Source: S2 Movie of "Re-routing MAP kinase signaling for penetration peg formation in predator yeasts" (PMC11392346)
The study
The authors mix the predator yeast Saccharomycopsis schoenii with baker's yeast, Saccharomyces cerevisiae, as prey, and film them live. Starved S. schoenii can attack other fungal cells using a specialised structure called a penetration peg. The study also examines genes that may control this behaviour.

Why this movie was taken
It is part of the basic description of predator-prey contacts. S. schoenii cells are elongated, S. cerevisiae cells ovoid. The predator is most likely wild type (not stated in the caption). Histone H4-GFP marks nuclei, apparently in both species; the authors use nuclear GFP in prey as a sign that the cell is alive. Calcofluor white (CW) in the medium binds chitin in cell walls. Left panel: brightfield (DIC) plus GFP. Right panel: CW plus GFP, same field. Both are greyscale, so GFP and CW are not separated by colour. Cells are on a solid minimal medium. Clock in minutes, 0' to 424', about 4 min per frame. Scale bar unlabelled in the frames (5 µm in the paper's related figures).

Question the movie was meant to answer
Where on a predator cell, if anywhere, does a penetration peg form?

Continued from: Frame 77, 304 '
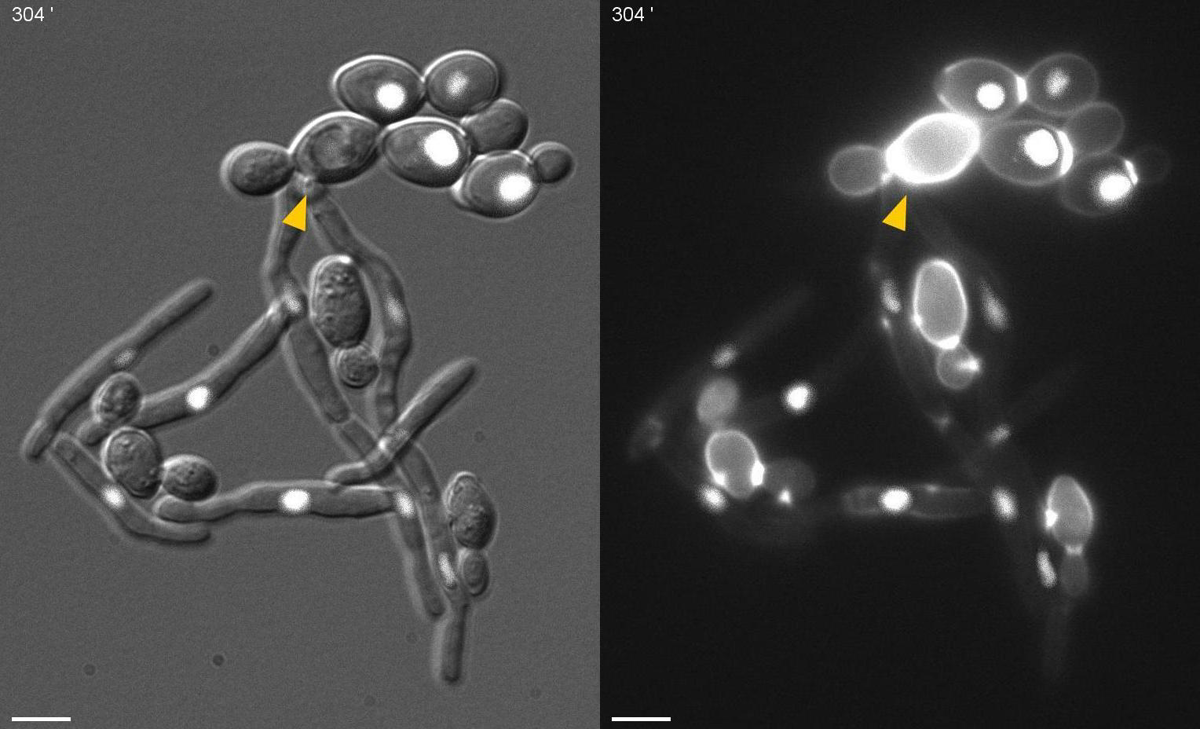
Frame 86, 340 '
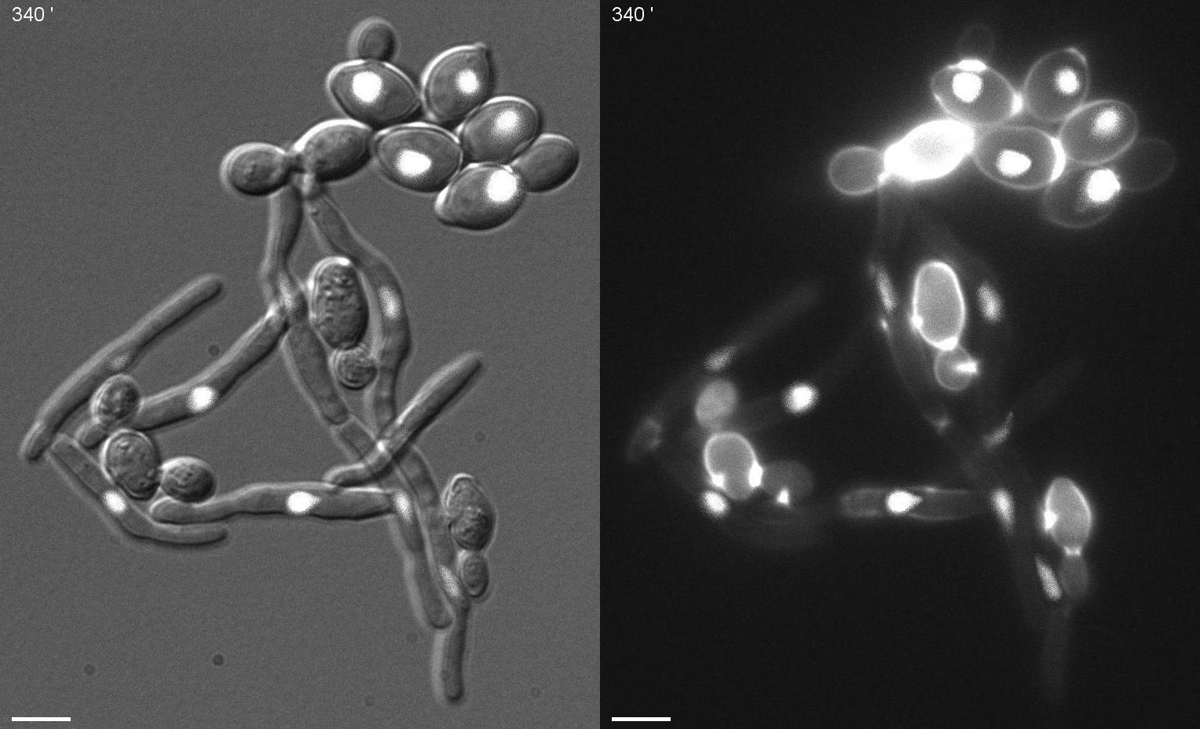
The latest victim now loses volume, as the attacked pair at the far left did. Her contents coarsen into granules by 312', and her outline shrinks from about 320' onward. That fits lost turgor after a breach, perhaps helped by the predator taking up her contents, although no transfer is visible. Her wall and intense Calcofluor stain persist, and a short, narrow link remains between her wall and the predator tips, possibly including the peg. No new prey cell loses its nucleus.

Her intact neighbour divides normally: chromatin stretches from the neck across the mother at 328', separates by 336' with a remnant still near the neck, and gives two compact nuclei by 340'. The uppermost prey buds beside a chitin patch from about 316', and the rightmost prey's bud enlarges strongly. Death therefore still follows predator contact rather than general decline.

Several predators also lengthen by about 1 to 1.5 µm at their free poles. Fed or not, they continue polar growth, but these frames cannot show whether prey nutrients support it.

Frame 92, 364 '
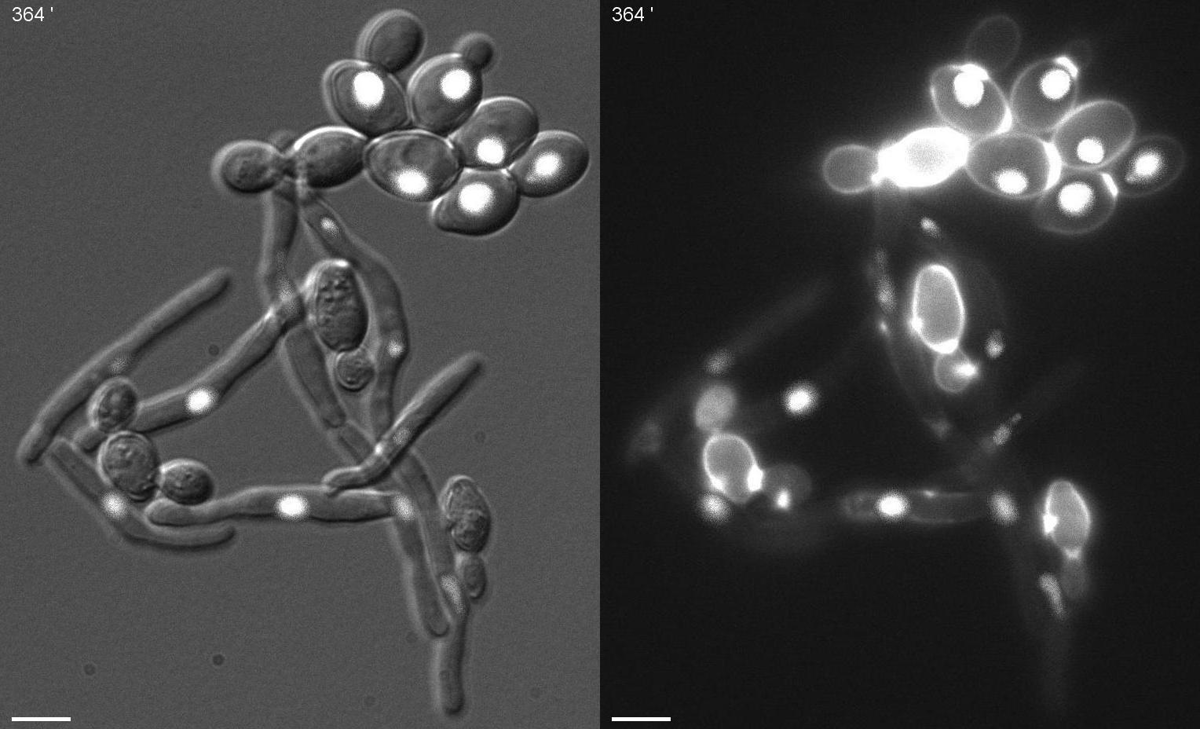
The predator to the right of the central mother, implicated in the latest kill, divides its nucleus. Its chromatin stretches along the cell from 344' to 348', a faint second mass appears toward the tip by 356', and two compact masses are well apart by 360' to 364'. One lies near the tip beside the latest victim. The other lies by the killed daughter of the central prey, whose chitin-rich spot faces this flank. This is probably the lineage that divided around 164', so it appears to have cycled again after feeding, although a link to prey nutrients remains inference. The left predator's nucleus is also stretched along its axis by 364', perhaps entering mitosis.

The rightmost prey completes mitosis. Its chromatin pokes into the neck at 344', retreats slightly, passes through at 352' to 356' and forms two nuclei by 360', on either side of a neck chitin band that was already there. The uppermost prey's bud enlarges, and the prey beside it pushes out a bud at its chitin-rich pole. No further prey loses its nucleus, and none of the killed cells recovers.

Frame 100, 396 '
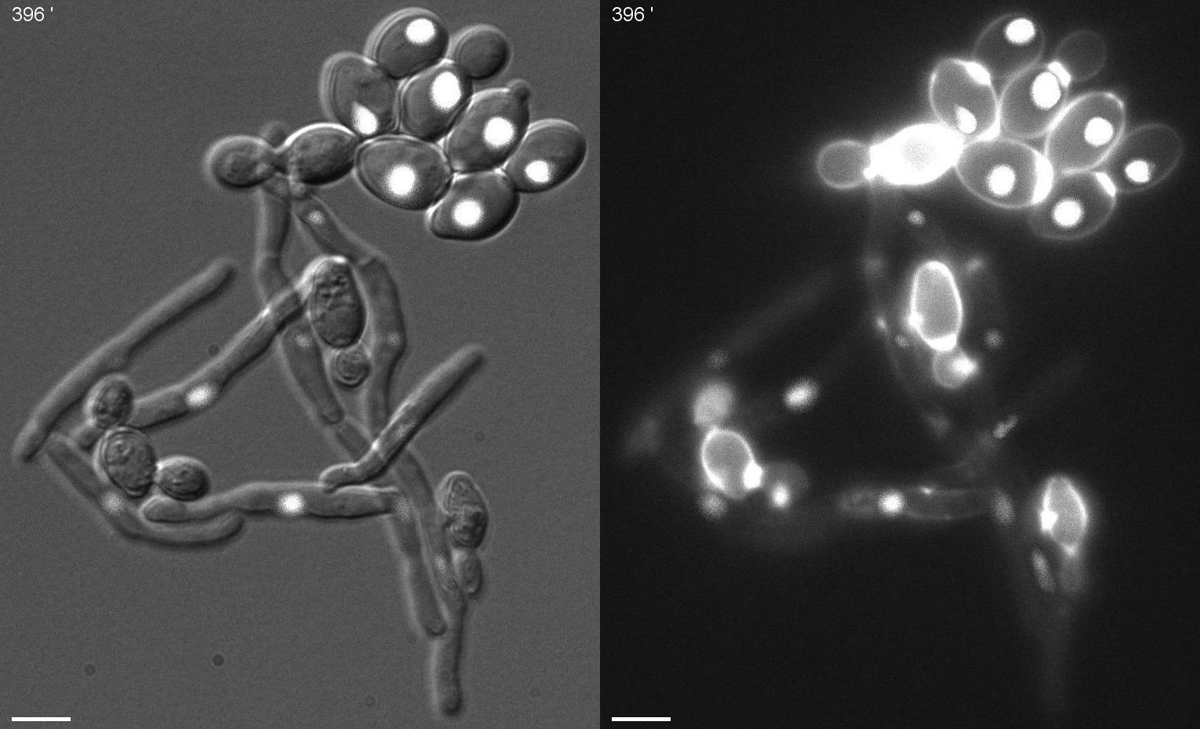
The predator to the right of the central mother is closing off its two daughter compartments. A thin Calcofluor-stained line appears across it between its separated nuclei at 376' and persists through 396', with a matching cross-wall in brightfield, so this is probably a septum. The tip near the latest victim and the flank facing the killed daughter now belong to different compartments.

The left predator divides its nucleus too. Its stretched H4-GFP splits into two masses by 368', and one lies far down the central mother's flank by 376'. The other travels the opposite way and sits near the tip beside the latest victim by 392'. A faint cross-band between them from 376' is probably another septum. Both predators have access to dead prey, though feeding remains unproven as the cause.

The uppermost prey also completes anaphase: chromatin enters the bud by 380', separates by 384', and the mother's nucleus moves to her opposite end by 392'. Its neighbour's bud enlarges, and another prey starts budding from a chitin patch. No new kill or recovery appears.

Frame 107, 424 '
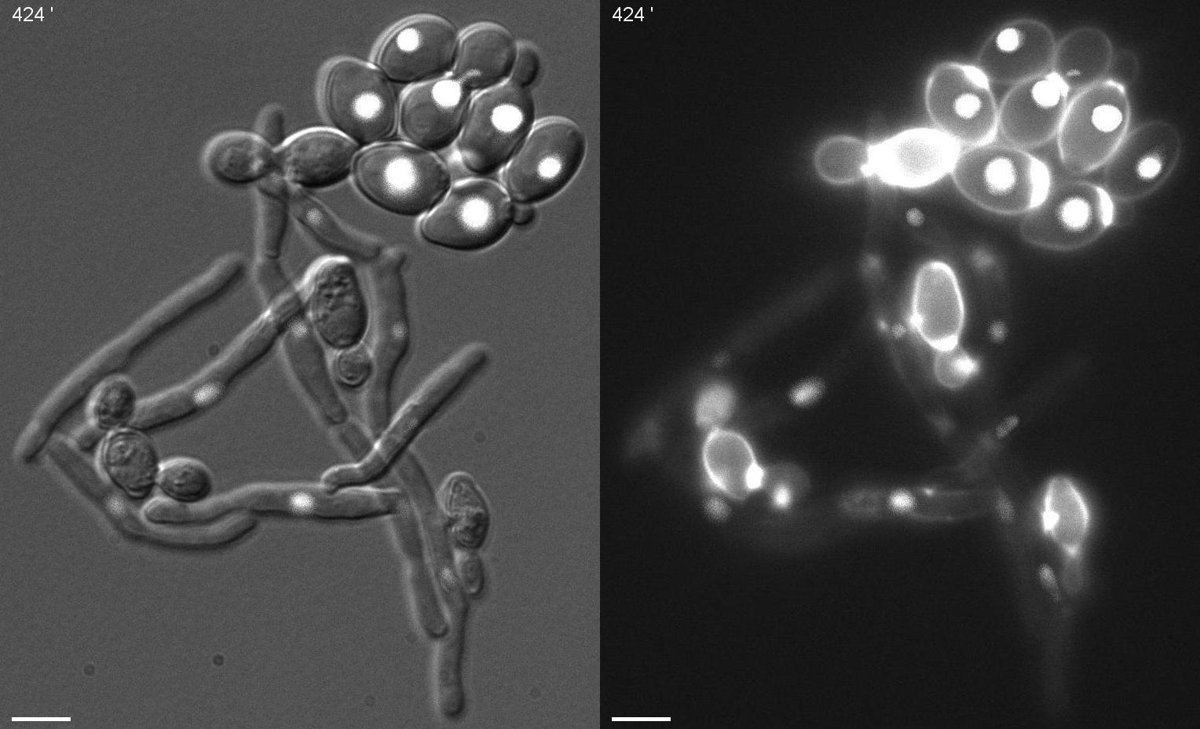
The predator to the right of the central mother completes cell division. Between 396' and 400' its two compartments come apart abruptly at the cross-wall formed 20 minutes earlier, swinging out of line so that each ends in a fresh, rounded pole. Such snapping is expected when a septum splits under turgor. One daughter keeps its tip against the latest victim, and the other keeps its flank against the killed daughter. The left predator's cross-wall is also distinct, but its halves stay aligned.

No new kill is visible, and the dead prey show no nuclear recovery. In the killed daughter, the chitin-rich rod seen since about 224' is in sharp focus at 400' to 404' and runs roughly 2 µm inward from the wall facing the predator's flank. This suggests a peg reaching into the prey, or prey chitin laid around one.

Living prey keep cycling. The uppermost mother's nucleus returns from her far end toward the cell centre, as expected after spindle disassembly. One recent bud enlarges and another prey starts a bud.

Across the movie, four attack sites lie on predator flanks, and three are at or near a pole. Pegs are therefore probably placed where prey is touched rather than at a fixed site, and contact does not always provoke one promptly.

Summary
*S. schoenii* probably kills by breaching a neighbour's wall locally at contact. In the best-resolved attacks, a chitin-rich spot forms there, then the prey's H4-GFP nucleus fails while its wall stays continuous. The first prey gains a spot by 4', has dim chromatin by 12' and none by 44', and it and its bud shrink between about 20' and 40'. The central prey's new daughter gains a spot at 72' to 76' and loses her nucleus by 92'. The far-left pair, which lacks nuclear GFP, gains spots from about 160' to 168', vacuolarises and collapses by 208'. The leftmost prey's bud loses its nucleus by 260', the central mother by 276', and the bud's own mother by 304'. No victim recovers. Prey beyond the predators' reach keep budding and dividing, so general decline does not explain the deaths. After its kills, the first attacker's lower pole, static until about 180', extends by roughly 9 µm. Several predators divide their nuclei (about 148', 164', 360' and 368'), and one splits at its septum by 400'. Feeding may support this, as earlier work suggests (PMC6175896), but no nutrient transfer is visible.

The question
The movie answers in part: pegs probably form wherever a predator touches prey. Flank sites are well resolved for the first prey (4' onward) and the central daughter (72' onward, an inward rod from about 224'), and fainter for the larger far-left prey and the central mother (from 268'). Three other sites are at or near poles: the far-left bud (168'), the leftmost bud (252' to 260') and its mother, where a refractile projection bridges the contact from 292'. Earlier work found Calcofluor-stained septa at peg bases (PMC6175896), but here Calcofluor cannot separate peg wall from prey chitin. Seven attacks are too few to establish a site preference.

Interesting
1. Two well-timed kills show about 8 minutes between spot and nuclear failure, but the far-left pair collapses about 20 minutes after its spots, and the central mother's spot becomes visible only after her nucleus begins to fail, then brightens. This argues against a fixed delay and hints that the chitin is partly the predator's. I am moderately sure; chitin-synthase-deficient prey, or prey walls labelled beforehand, would test it.

2. Mother and daughter die separately after nuclear division: the central mother outlives her daughter by about three hours, and the leftmost mother outlives her bud by more than 40 minutes. The first victim, attacked before division, shrinks together with its bud. A closed septum probably confines the damage, but neck chitin looks like a bar before and after mitosis, so the movie does not show closure. A cytoplasmic dye and a septum marker in prey would test this.

3. Contact and chitin do not by themselves mean death. The central mother survives beside predators for over four hours. From about 96', a chitin-rich spot also marks the place where one predator's pole presses on another's flank, yet that predator lives and divides. It could be an attempted peg, a defence or simple wall thickening at contact; the cause is a guess. Contact-to-kill times in three dimensions, with peg and wall markers in each species, would test this.

